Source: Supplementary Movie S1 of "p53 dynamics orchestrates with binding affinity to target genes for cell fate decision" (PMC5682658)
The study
The authors treat cultured human MCF7 breast cancer cells with the DNA-damaging drug doxorubicin at different doses and durations, follow p53 protein in single living cells, and ask how its level over time relates to what happens to the cell.

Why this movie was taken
It shows the prolonged, low-dose condition, 0.1 µM doxorubicin. Clonal cells express p53 fused to the fluorescent protein Venus (shown in grey; brighter means more p53-Venus), which the authors measure in the nucleus. Single panel, confocal microscope, 20x objective, 488 nm laser, one image every 30 min for 88 h. No bright-field channel, printed clock or scale bar is visible in the frames supplied. The coloured strip at the left edge is not explained.

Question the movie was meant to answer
How does the p53-Venus level in individual cells behave over time during prolonged low-dose doxorubicin, and what becomes of the cells?

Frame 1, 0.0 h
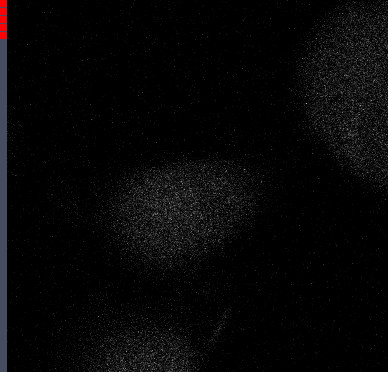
These MCF7 breast cancer cells carry working p53, the transcription factor that couples DNA damage to cell fate, here fused to Venus so that nuclear brightness tracks its amount. In unstressed cells, p53 is made continuously, but its target MDM2 ubiquitinates it and sends it to the proteasome, keeping the level low. Doxorubicin traps topoisomerase II on DNA and leaves double-strand breaks. From other work, the kinases ATM and Chk2 then shield p53 from MDM2, while p53 induces MDM2 and the phosphatase Wip1, which pull it back down. That delayed feedback can produce pulses about 5.5 h apart on average (PMC11965341), whereas heavier damage can push p53 into a sustained rise (PMC3702437). Through targets such as p21 and PUMA, p53 can favour arrest or death, so the movie probes which course each cell takes under 0.1 µM drug.

At this point p53 is low but detectable. Three cells, two of them cut by the field edge, give faint, diffuse p53-Venus. The central cell is slightly the brightest, but its glow is broad and soft-edged and probably includes cytoplasm as well as nucleus; the lower and upper-right cells are close behind, perhaps differing only in basal damage, expression or focal depth. No nucleus looks condensed or fragmented, and none shows a strong p53 response yet.

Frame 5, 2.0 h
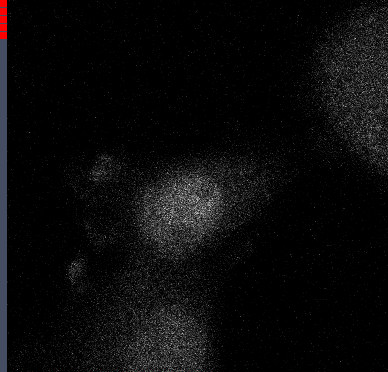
All three cells are beginning to accumulate p53, the central cell most strongly. Its nuclear p53-Venus rises about 2.5-fold from 0.0 h to 2.0 h, mostly from 1.5 h, when a compact nucleus starts to stand out from a dimmer cytoplasm. The lower cell gains about 80 per cent and the upper-right cell about 60 per cent, so the response is shared, with different strength in each cell. Since p53 is normally destroyed within tens of minutes, slowing its MDM2-driven turnover would let ongoing synthesis raise it on this timescale. That fits early ATM/Chk2 signalling from doxorubicin breaks, though neither is visible here. All three cells step up together by 0.5 h, so part of that first gain could be a focus or illumination change, and the central nucleus also looks tighter as it brightens.

Small, faint patches at the cell margins appear and vanish between frames, and are probably ruffles or blebs of moving cytoplasm. The nuclei remain whole, so they give no evidence of apoptosis.

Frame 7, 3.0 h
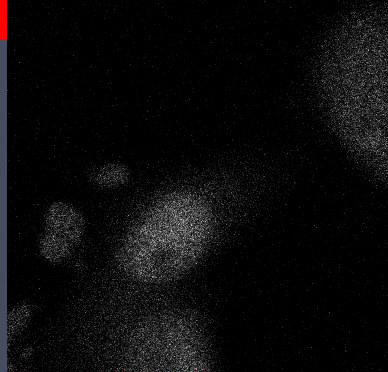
The central cell is moving or reorganising while its nucleus holds the p53 it had gained. Over the hour the nucleus shifts by about two fifths of its width, mainly toward the lower cell and slightly toward the marginal lobes, and elongates, leaving faint cytoplasm behind it. Its p53-Venus stays near the 2.0 h level, so synthesis and MDM2-driven destruction may be roughly balanced for now, though an hour is too short to call this a pulse peak. A darker patch inside the nucleus by 3.0 h is probably a nucleolus, from which p53 is largely excluded.

The lobes beside this cell are larger, rounder and sharper by 3.0 h, which favours bleb-like bulges over the thin ruffles I suggested. Blebs elsewhere often turn over within minutes, so these need not be the same ones enlarging. Actomyosin pressure could drive them during migration; fragments of another dying cell remain possible. The intact nucleus argues against late apoptosis here. The two neighbours keep the p53 they had gained.

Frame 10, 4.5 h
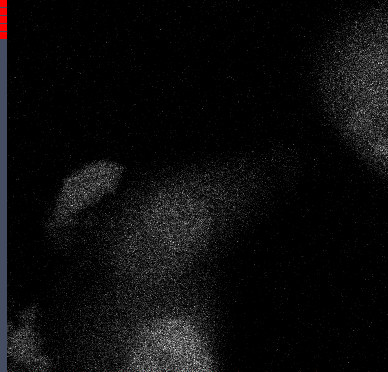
The three cells are completing a first p53 rise, with the central cell leading and its neighbours lagging by about an hour. The central nucleus reaches its highest p53 at 3.5 h, about a fifth above 3.0 h, falls back at 4.0 h and has lost half of it by 4.5 h, along with most of its contrast with the cytoplasm. Restored MDM2 activity could remove p53 this fast and end a first pulse. The simultaneous blurring of the nuclear edge, however, makes a shift out of the focal plane at least as likely. Nuclear envelope breakdown would also release p53, but no cell rounding supports it.

The lower cell's nucleus brightens by about half at 3.5 h and still stands out clearly from its cytoplasm at 4.5 h. The upper-right cell climbs more gently, by about a quarter over the interval, to roughly twice its starting level. Both fit slowed MDM2-driven turnover, and their continued rise while the central cell falls argues against a loss of signal across the whole field.

The marginal bodies change from several rounded lobes at 4.0 h to one tapered body at 4.5 h. Such remodelling favours active protrusions over inert apoptotic fragments, although their brightness above the adjacent cytoplasm remains unexplained.

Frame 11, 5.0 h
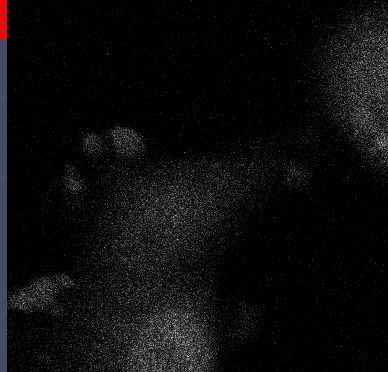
The central cell no longer shows a distinct p53-rich nucleus: what remained at 4.5 h has faded into a broad haze level with its surroundings. Continued MDM2-driven destruction could do this within half an hour, ending a first small pulse, but the nuclear outline is lost along with the signal. The marginal bodies are still fairly crisp, so the focal plane may now cut the cell's edge rather than its nucleus, and the fall cannot be read as p53 loss alone. This could also explain why those bodies outshine the adjacent, out-of-focus cytoplasm.

The single tapered body has given way to three separate patches, with an elongated one farther along the margin and faint ones on the opposite side. Turnover around the periphery suggests active blebbing or ruffling, though drifting debris is not excluded.

The lower cell keeps most of its raised p53 with a softer nuclear edge, and the upper-right cell is essentially unchanged.

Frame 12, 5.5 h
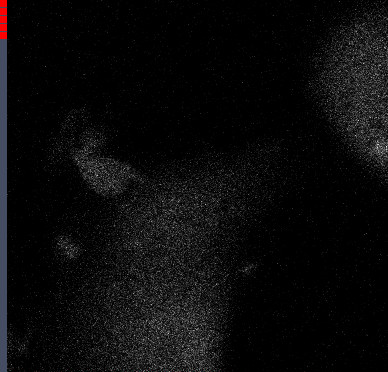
The lower cell is losing the p53 contrast it had built up: its nucleus dims by about a third and its edge dissolves into the surrounding haze. MDM2-driven destruction overtaking synthesis could clear p53 this fast, but the nuclear boundary fades with the signal, as it did in the central cell, so rounding up or leaving the focal plane is at least as plausible. The upper-right cell, which had doubled its p53 by 4.5 to 5.0 h, now also eases, by about 15 per cent. All three cells have thus passed a first maximum within about two hours of each other. That is what a first pulse started together by the drug would look like, and in other work MCF7 cells keep their first pulse in step after damage (PMC11965341). A shared drift in focus could mimic the falls.

The central cell still shows no resolvable nucleus. Beside it, the separate round bodies are replaced mainly by one larger, tapered body closer to the cell's edge, trailing faint material outward, while the elongated body farther along is gone. Merging, retracting protrusions could do this, but at 30 min spacing these may be new ones. The body has no nuclear structure, and its brightness probably reflects in-focus cytoplasm rather than p53 induction.

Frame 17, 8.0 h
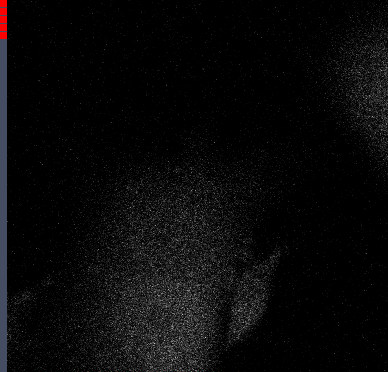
The first p53 maximum is subsiding in all three cells. The upper-right cell loses about 40 per cent of its p53-Venus signal from 5.5 to 8.0 h, dimming steadily, and by 8.0 h its visible part is smaller and soft-edged. MDM2-driven destruction could lower p53 over these hours, but the shrinking outline suggests the cell is also leaving the field or the focal plane. All three cells have now blurred, so a shared focus change also contributes.

The central cell drops by about a quarter by 6.0 h and then stays a nearly steady haze without a resolved nucleus. The lower cell reaches its low near 7.0 h and gains about a quarter by 8.0 h, when a faint rounded patch shows in its haze. That may be p53 starting to build again, but it is too blurred to separate from refocusing.

The marginal bodies keep turning over, and by 8.0 h a larger, tapered one lies on the opposite side, across a dark gap from the lower cell. That separation weakens my bleb reading: it could be a protrusion joined outside the focal plane, a neighbour's thin edge, or a drifting fragment. With no nuclear fragmentation visible, it does not establish cell death.

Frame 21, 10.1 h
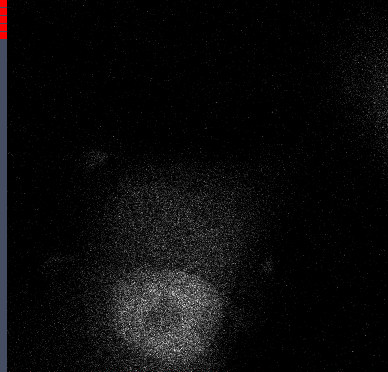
The lower cell is again showing a p53-rich nucleus. Its haze gathers into a rounded nucleus already by 8.5 to 9.1 h, brightens from 9.6 h, and by 10.1 h that nucleus is about 70 per cent brighter than at 8.5 h and well bounded, with a dim centre that is probably a p53-poor nucleolus. Coming about 5 to 6 h after its first rise, this fits a second p53 pulse, in which persistent breaks reactivate ATM/Chk2 once MDM2 and Wip1 have fallen. The nuclear edge sharpens as the signal climbs, however, so return to focus probably contributes. The central cell stays blurred, which points to a change in the lower cell's height or shape rather than a shared focus shift. An intact nucleus here argues against death as the cause of its earlier fading.

The upper-right cell fades further, perhaps partly by leaving the field or focal plane.

The 8.0 h body is gone by 8.5 h; others then appear on either side of the central cell and shrink to traces by 10.1 h. That turnover favours transient protrusions over the fragments I considered, though drift is still possible.

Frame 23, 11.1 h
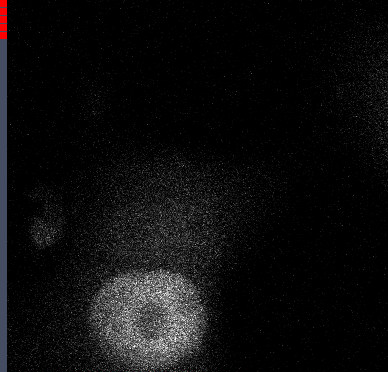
The lower cell keeps accumulating p53: its nucleus brightens at both 10.6 h and 11.1 h. Synthesis therefore still outpaces MDM2-driven destruction, as expected on the rising side of a pulse, when ATM/Chk2 signalling holds MDM2 off. The nucleus was already well bounded at 10.1 h and has not shrunk, so refocusing or compaction explains less of this gain than of the earlier one, though its edge does sharpen a little more. No plateau has appeared, so a pulse and a sustained rise cannot yet be told apart. The p53-poor centre persists, supporting a nucleolus, and the intact nucleus, which moves sideways by about a sixth of its width, gives no sign of apoptosis.

The central cell remains a blurred haze, and the upper-right cell stays dim at the field edge, so neither shows a matching rise. Beside the central cell, a large tapered body appears by 10.6 h and a smaller, hooked one lies farther down by 11.1 h, continuing the rapid turnover that probably reflects protrusions.

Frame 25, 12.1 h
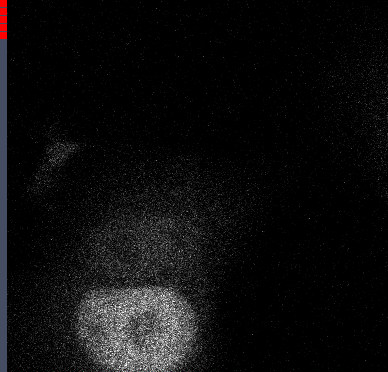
The lower cell's p53 rise has slowed: its nucleus stays about as bright at 11.6 h and 12.1 h as at 11.1 h, so synthesis and destruction may be close to balance. MDM2 induced by p53 itself could bring this about near a pulse peak, but one hour cannot distinguish a peak from the start of a sustained plateau. The p53-poor nucleolus moves with the intact nucleus, which shifts away from the central cell and flattens on the side facing it. Crowding or cytoskeletal pull between the two cells probably deforms it; this is not apoptotic shrinkage.

By 12.1 h the central cell's haze gathers into a faint, rounded, probable nucleus pressed close to that flat side. This could be p53 building up again, or the nucleus returning toward focus. The upper-right cell dims slightly.

Marginal bodies appear on opposite sides at 11.6 h, and only an elongated one remains by 12.1 h. Such turnover still suits protrusions, but drifting fragments are not excluded.

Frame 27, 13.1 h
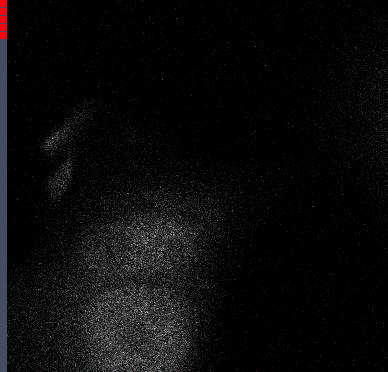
The lower cell's p53 plateau is ending: its nucleus dims modestly by 12.6 h, and by 13.1 h it holds roughly half of its plateau brightness. MDM2 built up by p53 itself could clear the protein this fast, closing a second pulse about 7 h after the first apparent peak, which makes the sustained plateau I left open less likely. At 12.6 h the nuclear edge and p53-poor nucleolus are still visible, so the early dimming may be real p53 loss. By 13.1 h both have blurred, so a shift out of focus probably exaggerates the steeper drop.

The central cell gains about a quarter in nuclear p53 signal, nearly all of it by 12.6 h, supporting the nucleus I tentatively identified. Its edge stays soft, so p53 may be accumulating out of phase with its neighbour, though partial refocusing could contribute.

Marginal bodies switch to the opposite side at 12.6 h, then reappear as two elongated pieces on the original side, again suggesting short-lived protrusions. Neither nucleus shows fragmentation.

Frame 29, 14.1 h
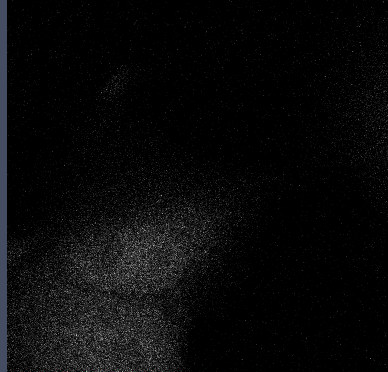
The lower cell keeps losing p53-Venus signal, while the central cell roughly holds the level it had gained. The lower nucleus dims at 13.6 h and, more slowly, by 14.1 h, merging with its surroundings. That fits MDM2-driven destruction completing the second pulse's fall, although the lost nuclear edge means focus still contributes.

The central cell's rise has stalled. At 13.6 h its nucleus is better bounded and shows a p53-poor patch, probably a nucleolus, which firms up its identification. By 14.1 h that detail has blurred with little change in overall brightness, so p53 may be near balance, and the cell now matches or slightly exceeds its neighbour. The two remain out of phase, as expected if each runs its own feedback loop. Both shift slightly in the same direction, probably moving together.

One marginal body appears beside the lower cell at 13.6 h. By 14.1 h only a faint one remains, well beyond the central cell, where a drifting fragment is as plausible as a protrusion. Neither nucleus visibly fragments.

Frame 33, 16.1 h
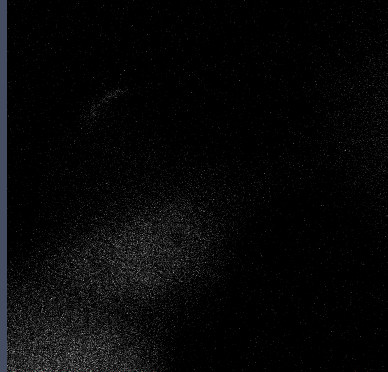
The lower cell is migrating away from the central cell while its p53 fall levels off. Its nuclear haze slides gradually toward the field edge and the dark gap between the cells widens, yet what remains in view is about as bright at 16.1 h as at 14.1 h. Residual synthesis may now balance MDM2-driven destruction, as in the trough after a pulse, but the cell is too blurred and cut off to be sure.

The central cell loses about a third of its p53-Venus signal, nearly all of it by 14.6 h, then changes slowly. This could be MDM2 ending the modest rise it had held since about 12.6 h, or continued defocus. The upper-right cell also dims slightly, so neither cell shows a new pulse.

Beyond the central cell, the marginal body becomes an arc at 14.6 h, thickens into an arch by 15.1 h, vanishes at 15.6 h and returns as a thin arc. Its curve cups toward the cell's faint haze, which makes a ruffling cell edge likelier than the drifting fragment I considered at 14.1 h. Neither nucleus visibly fragments.

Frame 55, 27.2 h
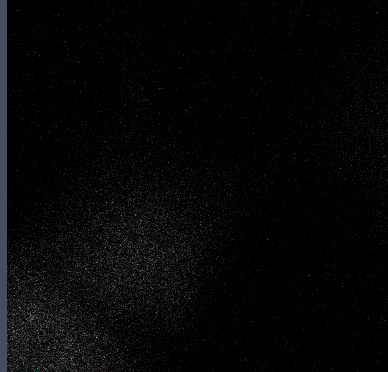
The cells stay alive in low-dose drug without a sustained p53 build-up. The central cell keeps modest p53: its signal draws into an elongated, better-bounded oval by 18.1 h, holds to 21.6 h, then dims and spreads into a broad haze by 27.2 h. MDM2-driven turnover could lower p53 this way, but the simultaneous spreading suggests that the nucleus also leaves focus.

The lower cell's p53 signal falls by about 19 h, brightens at the field edge at 23.6 h and is dimmer again by 25.1 h. That rise, roughly 12 h after its 11 to 12 h peak, could be a later pulse, with one between missed, but the cell is too cut off to count pulses. It is back farther into view by 27.2 h, so its departure was not steady migration.

The upper-right cell stays weak. No cell visibly divides or fragments, which is compatible with p21-mediated arrest but does not show it. The marginal arc is gone by 18.1 h; brief bodies at 18.6 h and 25.1 h fit transient protrusions.

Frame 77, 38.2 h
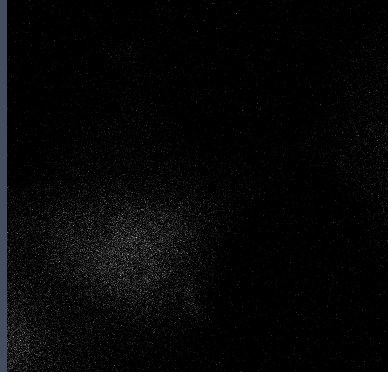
The two cells raise nuclear p53 out of step with each other, so the damage response is still active after more than a day in drug, without a lasting build-up. The central cell makes a weak rise first: its p53-Venus is about 60 per cent higher near 29.7 h than at 27.7 h and is lost again by 31.7 h. After a low near 33.2 h its nucleus gathers and brightens about threefold to a high at 36 to 37.5 h, then dims by about a third by 38.2 h. The two highs lie about 7 h apart, which fits pulses. The signal spreads at the low and tightens at the high, so refocusing exaggerates the swing, but the total signal over the cell rises as well.

The lower cell climbs from about 28.5 h into a rounder, better-bounded nucleus at the field edge, peaks near 31.7 h at about twice its starting level and falls back by 33.2 to 34.7 h. Coming about 8 h after its 23.6 h brightening, this fits another pulse, with unrepaired breaks re-engaging ATM/Chk2 before MDM2 clears p53 again. Drift out of view also contributes.

A thin body at the central cell's margin is seen repeatedly from about 32 h to 38.2 h, so it is probably one longer-lived process. No cell visibly divides or fragments.

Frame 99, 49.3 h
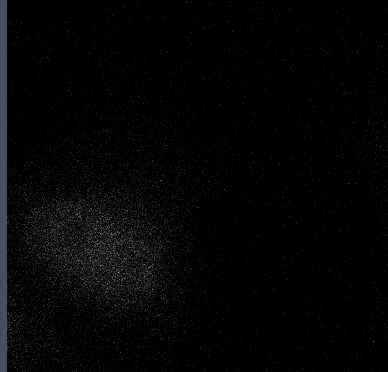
The central cell lets its p53 fall and then rebuilds it twice, so its damage response can still be re-engaged after two days in drug. Its nuclear signal fades from 38.2 h to a low at about 40 to 42 h, as MDM2-driven destruction would produce, and recovers by roughly 70 per cent to a high near 44.5 h. It then drops by more than a quarter to 47.3 h and is back at the earlier high by 49.3 h, in an elongated, better-bounded nucleus. The 44.5 h high comes about 7 to 8 h after the one near 37 h, so it is probably a pulse of its own, though a weak one. This fits renewed ATM/Chk2 signalling from persistent breaks, but the sharper edge at each high means refocusing contributes. The intact nucleus also drifts about half its width away from the upper-right cell, probably as the cell migrates.

The lower cell brightens slightly at the field edge near 39 to 40 h, about 8 h after its 31.7 h peak, then fades as its neighbour recovers, keeping the two out of phase. Its position, and the upper-right cell's near disappearance, could partly reflect leaving view. The streak at the central cell's margin persists to about 42.7 h and is gone by 43.7 h, long-lived enough for a thin cell process. No cell visibly divides or fragments.

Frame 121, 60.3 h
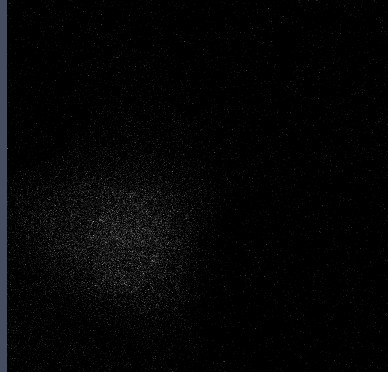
The central cell lets p53 fall, rebuilds it and lets it fall again, so its feedback loop still cycles after more than two days in drug. Its nuclear p53-Venus stays high from about 49.8 to 51.8 h, fades by nearly half to a diffuse low near 54.3 h, doubles to a clear high at 57.3 h and is down by about a third at 59.3 to 60.3 h. The highs lie roughly 6 to 7 h apart, which fits successive pulses: MDM2 clears p53, then persistent breaks probably re-engage ATM/Chk2. The signal also spreads at the lows and tightens at the highs, so the nucleus moving through focus produces part of this. The total signal over the whole cell rises and falls too, by about 70 per cent up to the 57 h high, which favours a real change in p53.

The nucleus changes from elongated to rounder and drifts back toward the upper-right cell by about a third of its length, suggesting wandering rather than directed migration.

The lower cell keeps weak signal at the field edge to about 52 h, then almost disappears, as does the upper-right cell; leaving view could explain both. The central cell neither divides nor fragments visibly, which is compatible with arrest but does not establish it.

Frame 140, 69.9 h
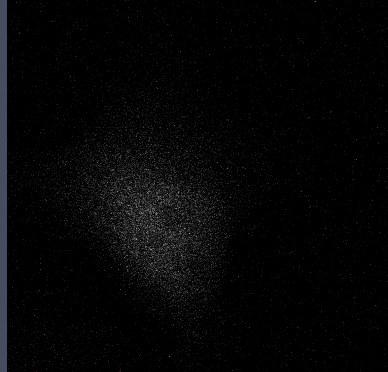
The central cell runs p53 up, down and up again, so its feedback loop still cycles after almost three days in drug. Nuclear p53-Venus climbs about 70 per cent to a high at 63.4 to 63.9 h, some 6 h after the 57.3 h high, halves by 65.4 h, stays low through about 68.4 h and is clearly higher at 69.9 h. The 6 to 7 h spacing fits pulses in which MDM2 clears p53 and persistent breaks probably re-engage ATM/Chk2. The 63.4 h high brings a tighter outline and a p53-poor patch, probably a nucleolus, so focus contributes. The total signal over the cell follows the same course, though, so p53 itself probably cycles.

From 65.4 h the cell's signal stretches into a wedge with one straight flank and shifts toward the upper-right cell, probably through migration or pressure from a neighbour with little visible p53. Neither neighbour shows a clear response, and the central cell does not visibly divide or fragment.

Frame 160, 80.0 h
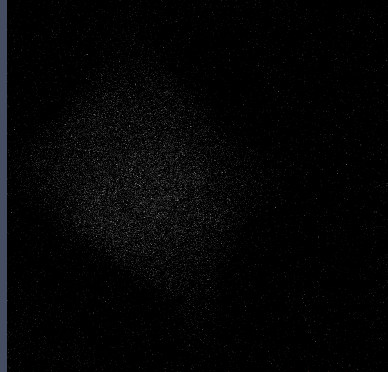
The central cell carries p53 to a peak at 70.4 h, about 7 h after the last one, then lets it fall and does not clearly rebuild it, so MDM2-driven destruction again probably outpaces synthesis. Nuclear p53-Venus drops by about a third by 71.4 h, when a p53-poor patch, probably a nucleolus, is still discernible, then further by 73.4 h, and stays low through about 77.4 h. A slight gain at 78 to 79.5 h, about 8 to 9 h after the peak, is lost by 80.0 h. It could be a weak pulse but is too small to count.

The signal also widens to nearly twice its area, a broad, angular shape in which nucleus and cytoplasm can no longer be separated. Peak brightness more than halves while the total over the cell falls only by about a third, so spreading or defocus explains much of the dimming. The straight flank persists, so the cell itself may be spreading and flattening. Arrested or senescent cells often do this after doxorubicin, but nothing here reports senescence. No rounding, division or fragmentation is visible, so the cell appears still to be alive. Neither neighbour shows a clear p53 response.

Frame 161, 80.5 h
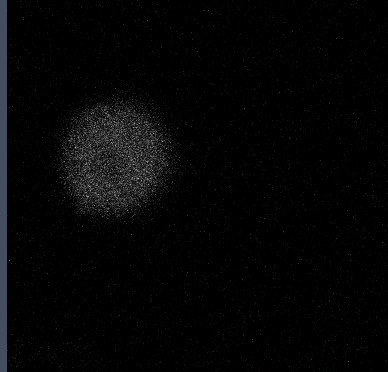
The central cell has abruptly rounded up, pulling its broad, angular spread into a compact disc of half the area toward one side of its former extent within half an hour. The faint cytoplasm and straight flank are gone, so this looks like a change in the whole cell, probably driven by loosening adhesions and cortical actomyosin contraction.

The p53-Venus signal is more than twice as bright at its peak, but the total over the cell hardly changes. The same protein gathered into a smaller, thicker cell would explain that, so the jump is not evidence of new p53. Refocusing of an intact nucleus is the main alternative, although the lower cell's faint trace at the field edge does not change, as a shared focus shift might have made it.

Mitotic entry would round the cell this fast and spread p53 through it once the nuclear envelope breaks down; the slightly dimmer centre could then be chromosomes, although a nucleolus is also possible. Early apoptosis or detachment would also round it, but there is no blebbing or fragmentation. If mitosis follows, the arrest I considered for this cell would not have been permanent. Neither neighbour shows a clear response.

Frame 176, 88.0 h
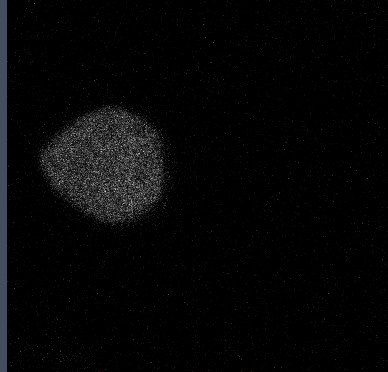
The central cell's compact body holds raised p53 to the end of the movie. Its p53-Venus climbs by about a third between 80.5 and 85.5 h and the total signal rises by about a quarter, so p53 is probably still accumulating, with synthesis ahead of MDM2-driven destruction; a sharper edge helps only early on. By 87.0 h the body is about a seventh dimmer, but its area has grown by about a quarter and its total has not fallen. The protein is therefore spread over a wider section rather than lost, and no end to the high is seen.

What the disc is remains uncertain. A small p53-poor patch visible to about 86 h could be a nucleolus in a nucleus that has come back into focus. Yet at a short distance outside the disc the signal is almost nil, where the same cell at 3.0 h had cytoplasm at nearly a fifth of its nuclear level. That favours a whole rounded cell.

From 84.5 h it becomes oval and by 88.0 h it tapers at one end, as a rounded cell or a pulled nucleus might. Mitosis is now unlikely, since nothing divides in 7.5 h. Absence of fragments does not show survival: MCF7 cells lack caspase-3 and can die without forming apoptotic bodies (PMC2376174). Arrest, detachment and early death all stay open, and the neighbours' fates are unresolved.

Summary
These MCF7 cells run a p53 feedback loop. From other work, doxorubicin breaks activate ATM/Chk2, which shield p53 from MDM2; p53 then induces MDM2 and Wip1, which bring it down. At 0.0 h p53-Venus is low. All three cells then rise, peaking at about 3.5 h (central), 4.5 h (lower) and 4.5 to 5.0 h (upper-right), and subside by 6 to 7 h. The lower cell rises again to a plateau at 11 to 12 h, halves by 13.1 h, and brightens near 23.6, 32 and 39 to 40 h before leaving view. The central cell has highs near 30, 37, 44.5, 50 to 52, 57, 63.5 and 70.4 h, about 7 h apart on average. At 80.5 h it becomes a compact disc that holds raised p53 to 88.0 h. Signals usually blur as they fall and sharpen as they rise, so focus shares in many changes. The central cell's total signal also follows most of its later cycles, which focus explains less easily.

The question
This movie answers it partly. p53 rises and falls repeatedly in single cells, which fits pulses rather than one early, lasting build-up. From about 42 h the central cell's lows in total signal also creep up, so later cycles ride on more p53. The authors' legend calls this movie dual-phase pulses. In their 0.01 µM movie, labelled single-phase, the main cell's clearest highs fall before about 42 h. The fate is not settled. No division or nuclear fragmentation is visible, but the 80.5 h change resembles the sudden collapse of the cell in their 10 µM movie, and MCF7 cells can die without apoptotic bodies (PMC2376174). Survival to 88.0 h is therefore not established. The neighbours' fates are unknown.

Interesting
At 80.5 h the central cell's peak signal doubles while its total hardly changes, and no cytoplasm remains around it. The cell may have rounded up whole, or its nucleus may have returned to focus. I favour rounding with low confidence; bright-field imaging, z-stacks, a nuclear marker and a death dye would tell.

The first rise is nearly in step in all three cells, but later neighbours differ, for example at 13 h and 38 to 45 h. In other work MCF7 cells lose step by the second pulse (PMC11965341). Differing break loads or feedback timing could cause this. I am moderately confident of the asynchrony, not its cause; a live break marker such as 53BP1, in many cells, would test it.

Small bodies come and go beside the cells, mainly in the first 16 h, while one thin streak is seen from about 32 to 43 h. They are probably blebs or ruffles and a longer-lived process. Confidence is low; a membrane label at one-minute intervals and an untreated control would tell.

